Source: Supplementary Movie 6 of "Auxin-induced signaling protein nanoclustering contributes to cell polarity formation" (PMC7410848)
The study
The authors use Arabidopsis thaliana cotyledon pavement cells, the puzzle-shaped epidermal cells, to ask how proteins and lipids of the plasma membrane are organised during cell polarity formation, and what the hormone auxin, sterols and cortical microtubules do in it. ROP6 is a Rho-like GTPase involved in shaping these cells.

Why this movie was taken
It is an example of the single-particle tracking. A 2-3-day-old cotyledon pavement cell expresses mEGFP-ROP6 (green) from the ROP6 promoter. The caption gives no treatment or mutant background, so an untreated wild-type cell is likely but not certain. TIRF microscopy, aimed at the outer (periclinal) cell surface; single panel; 10 frames per second, 200 frames, clock 0 to 19.9 s. Coloured lines are software tracks (Imaris) drawn as tails of 10 time points; their colour gives absolute time in the movie (bar from blue, early, to red, late), not speed or a second marker. Scale bar 2 µm.

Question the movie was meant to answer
How is mEGFP-ROP6 distributed at the cell surface, and how does its signal behave over about 20 s?

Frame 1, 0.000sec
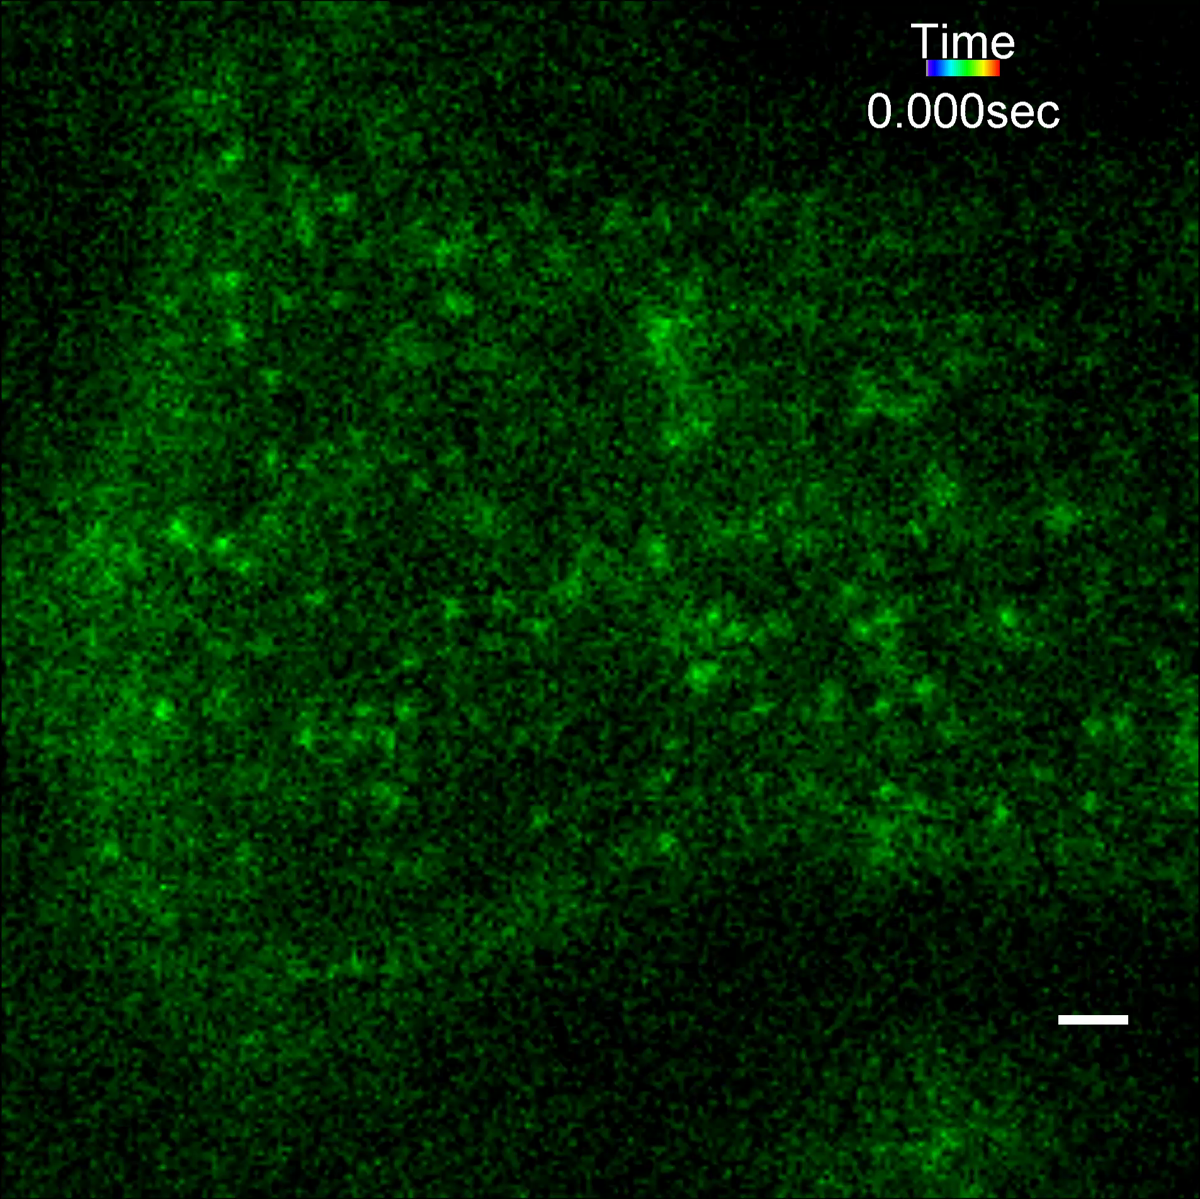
The outer plasma membrane of a young cotyledon pavement cell carries mEGFP-ROP6 both as a faint, diffuse pool and as scattered brighter spots. ROP6 is a molecular switch: exchange factors load it with GTP, and GAPs return it to the GDP state. From other work, a C-terminal lipid anchor and a nearby basic stretch hold it on the inner leaflet, where anionic lipids help retain it, while GDI proteins can extract the inactive form into the cytosol. In pavement cells, active ROP6 works through RIC1 and katanin to order the cortical microtubules that restrain growth at indentations, and auxin promotes this pathway.

The recording asks whether ROP6 diffuses freely or is held in small domains, and for how long. In this frame many spots are a few hundred nanometres across, near the optical limit, so they could be nanoclusters much smaller than they look, and brightness alone does not give their molecule number. Some merge into irregular patches, including an elongated one in the middle of the cell surface. The dark areas probably reflect membrane outside the evanescent field, so they need not lack ROP6. No tracks exist yet, so mobility and lifetime remain open, and the fluorescence does not report GTP state.

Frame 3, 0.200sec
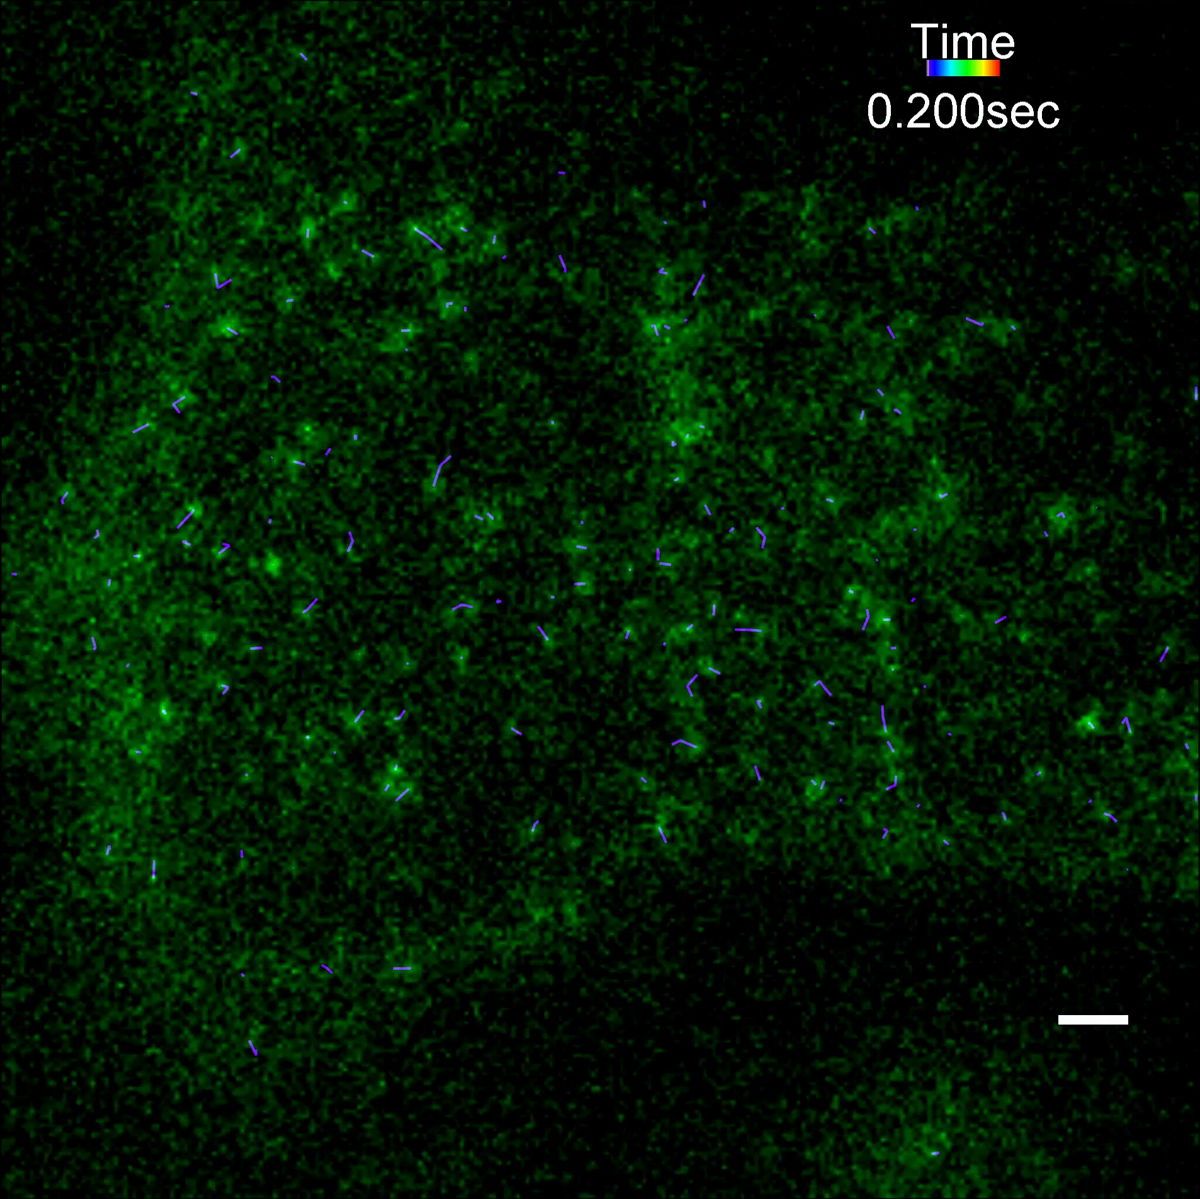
MEGFP-ROP6 at the outer membrane already shows a wide range of mobility. Over one or two 0.1 s steps, some tracked particles barely leave their starting point, while others move about 0.3-0.5 µm per step, and a few cover nearly 1 µm in total. Neighbouring tracks point in different directions and several bend sharply, which argues against sample drift or shared flow and fits lateral diffusion of a lipid-anchored protein. The shortest moves are within localisation error, and the longest could be wrong links between crowded spots, so two steps cannot yet separate free from confined molecules.

The elongated patch and a bright spot near the left cell margin persist, while other spots fade or appear. Patches could therefore outlast the molecules in them, but this is a guess. The signal drops by over a third on the cell after the first frame, but the dark area beside the cell drops by about half, so fading background and video encoding probably add to mEGFP bleaching. The drop therefore does not show ROP6 leaving the membrane, and a lost spot need not mean dissociation.

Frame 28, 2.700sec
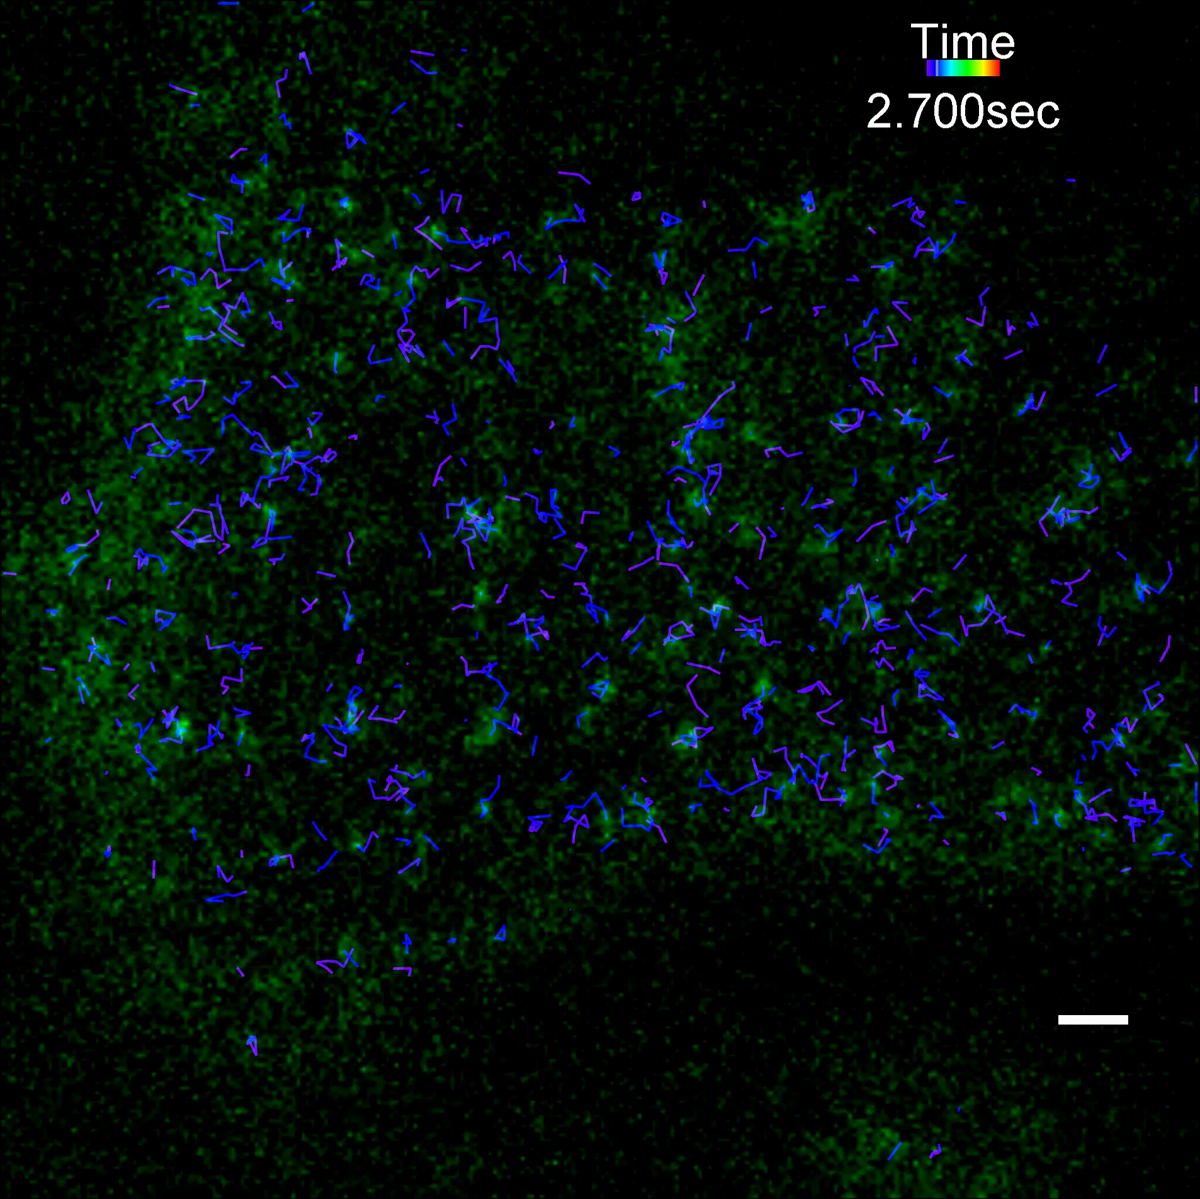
MEGFP-ROP6 keeps moving in short, randomly turning paths, but some membrane sites are visited again and again. Most paths stay within about 1 µm, and a few wander further. Left of the cell's middle, a knot about 1 µm wide builds up from 0.2 s onward at a spot that still carries signal, and tracks also gather along the central elongated patch. Probably these sites transiently hold ROP6 in a favourable lipid or protein environment while molecules exchange. Crowding could also produce the knots, because dense spots are easily cross-linked by the tracking.

Individual bright spots often fade within a second, whereas the patch remains, though dimmer. This supports the guess that domains outlast the visible particles in them, but bleaching, blinking and unbinding would all end a track. Paths from the first 0.2 s are still drawn, so the denser tracks accumulate over time and do not show ROP6 recruitment.

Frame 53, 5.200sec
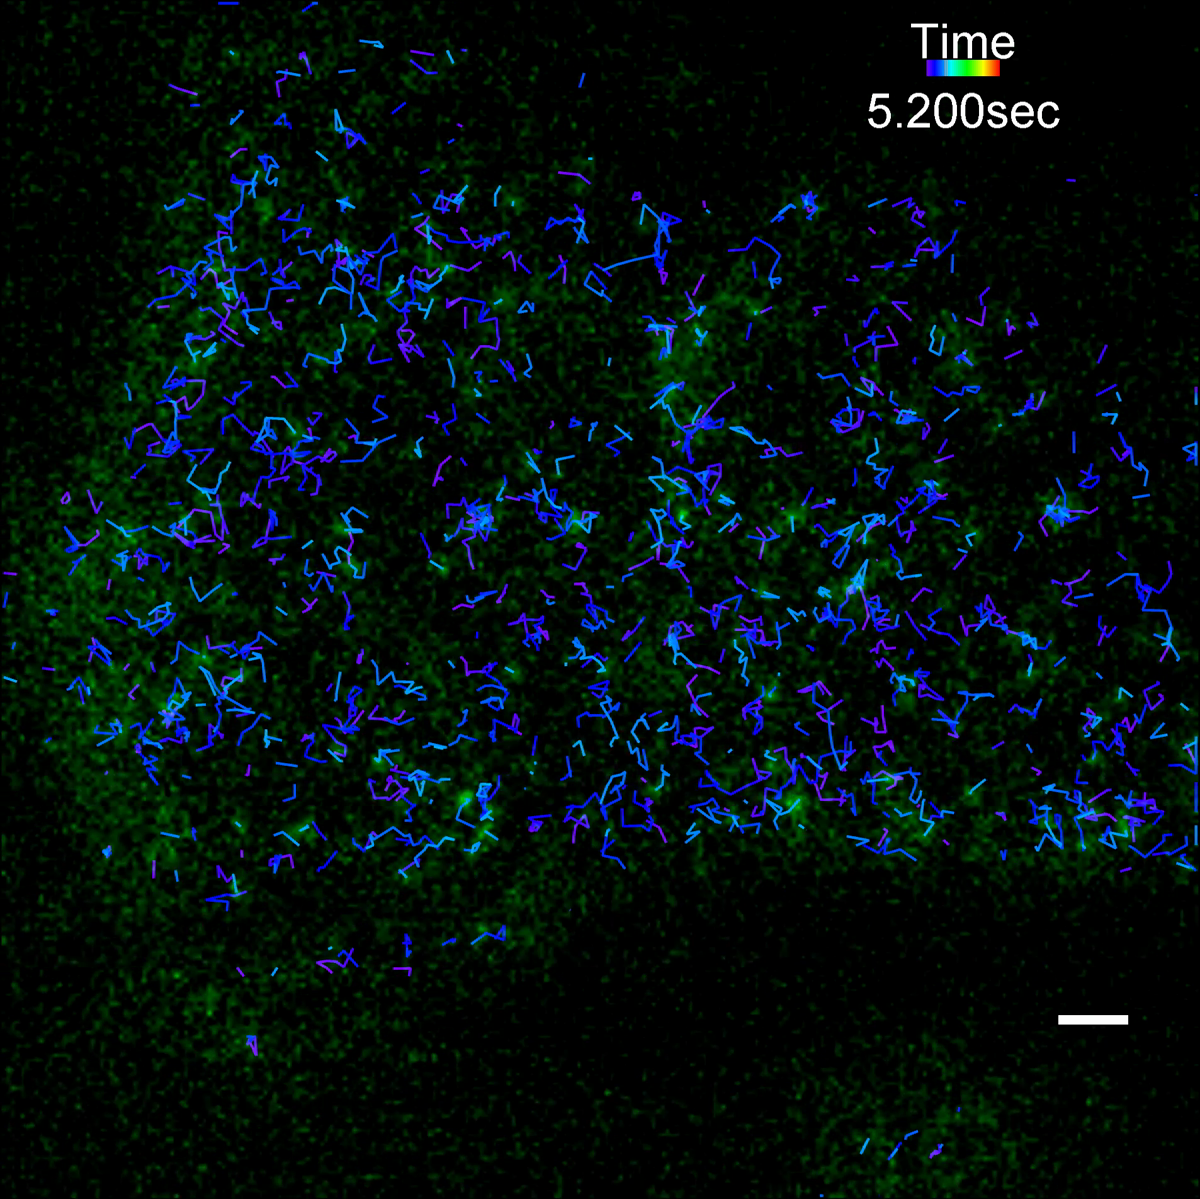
MEGFP-ROP6 is still wandering in short paths, but the sites that hold it differ in how long they stay busy. The knot left of the cell's middle stays bright to about 3 s, then dims and gains few new paths by 5 s, although its signal remains somewhat above the cell average. Meanwhile fresh paths gather right of the middle and, most densely, toward the upper left of the cell surface. A site may therefore take in fewer visible ROP6 particles without emptying, although bleaching of its molecules would look similar.

Below and left of the central patch, a spot stays within about 1 µm from 3.0 to 4.7 s and is gone by about 5.1 s. That fits local trapping of one cluster or repeated arrivals at one site. The patch itself still glows faintly and gains new paths, supporting a longer-lived domain.

Just above its upper end, one bright particle covers about 1.7 µm in a nearly straight line between 3.6 and 4.1 s. It does so in several successive steps of ordinary length, so a run of diffusive steps by a fast particle explains it, and a single linking error is less likely.

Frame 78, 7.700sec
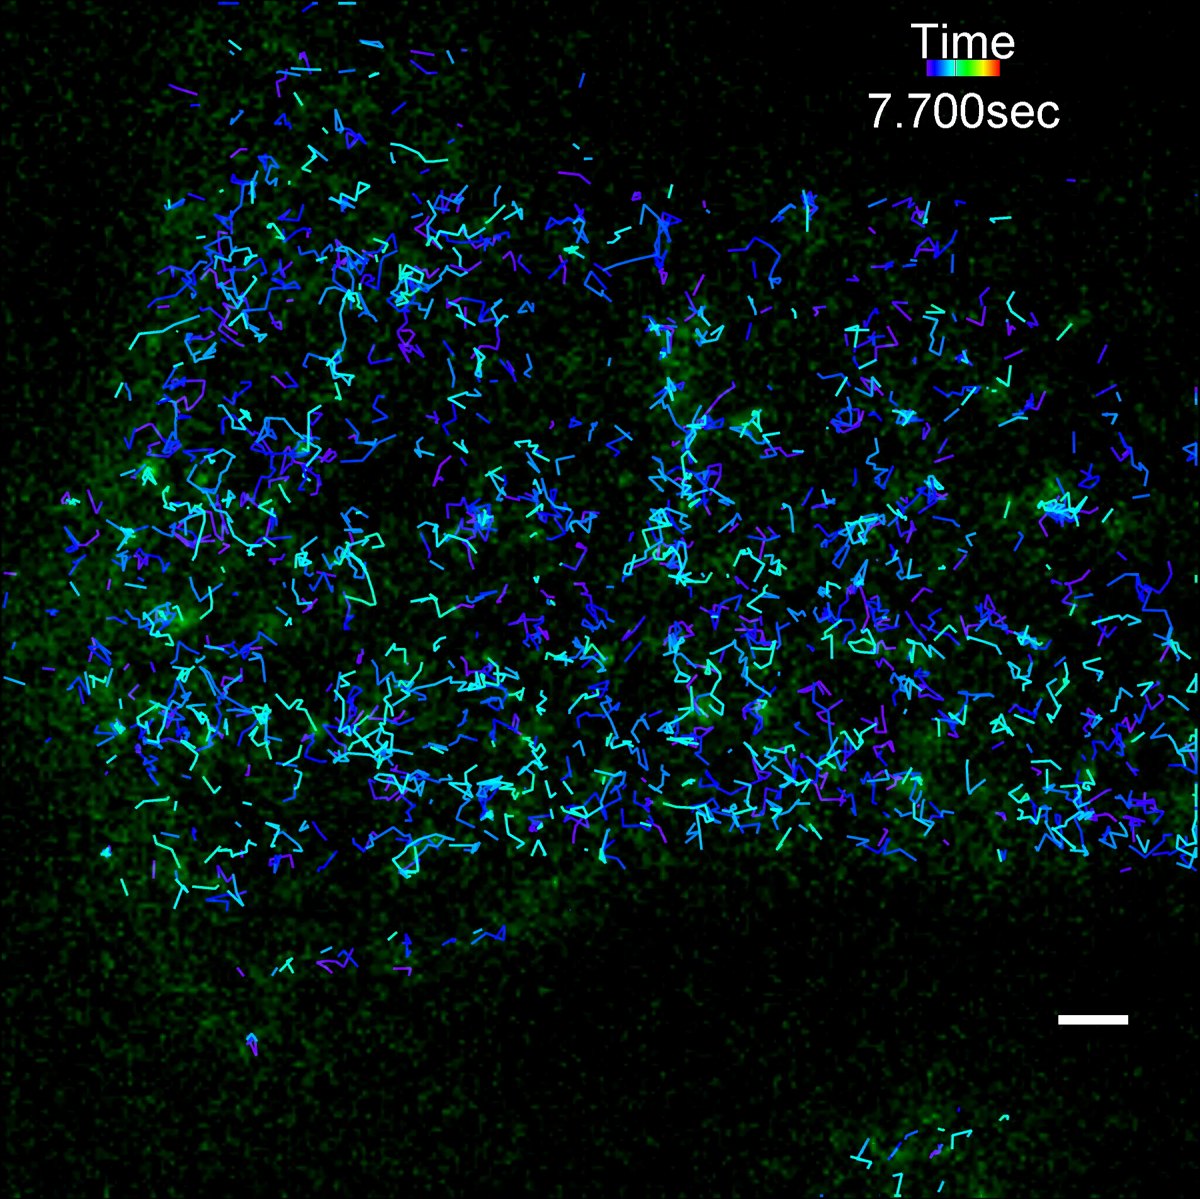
MEGFP-ROP6 keeps being held briefly at particular membrane sites, and a new site forms in this interval. In the lower left of the cell surface, a bright spot appears by about 6.1 s, is brightest from 6.5 to 7.2 s and stays within an area 1-2 µm wide. Fresh short paths pile up around it, at 6-7 times the average density for the cell, then it dims by 7.7 s. This fits a small domain that captures ROP6 for a second or so, although one slowly moving cluster that bleaches would look the same.

Other sites last longer. A spot near the right side of the cell still glows and gains paths, as does the lower part of the central patch. Signal also returns at or near the knot left of the middle at about 5.6 and 7.3 s, which could be reoccupation or blinking.

A few particles cover about 2 µm between these sites, so mobile and held ROP6 probably coexist.

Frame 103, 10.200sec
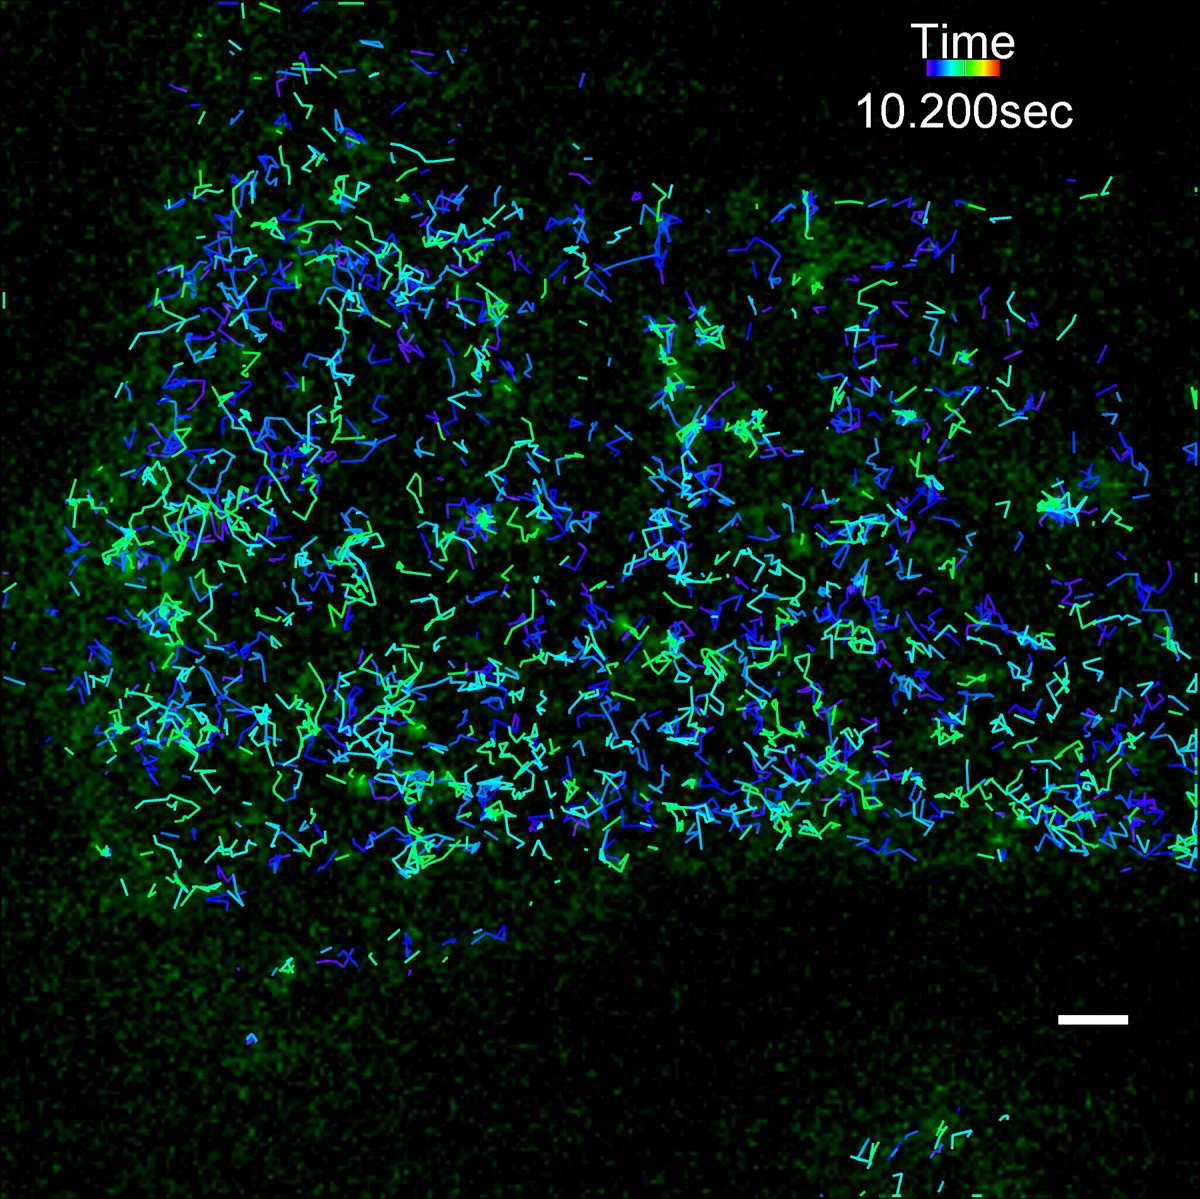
MEGFP-ROP6 keeps returning to some membrane sites while a new one becomes occupied. Toward the upper right of the cell surface, an area 1-2 µm across that showed little signal at 7.7 s brightens by about 9.8 s and is still lit at 10.2 s, with fresh short paths bunched within about 1 µm. ROP6 probably gathers there by diffusing in along the membrane, although delivery from the cytosol or a local shift of the membrane into the evanescent field would look similar.

Older sites persist. The spot near the right side of the cell and the one just right of the central patch both gain fresh paths on top of earlier ones, and the patch's upper end is revisited too. Reoccupation over several seconds, by paths that each last well under a second or so, strengthens the case for domains that outlast individual visible particles. The newest tracks now nearly match the mEGFP hue, so they can exaggerate local brightness. Elsewhere, particles still turn randomly, without a shared direction.

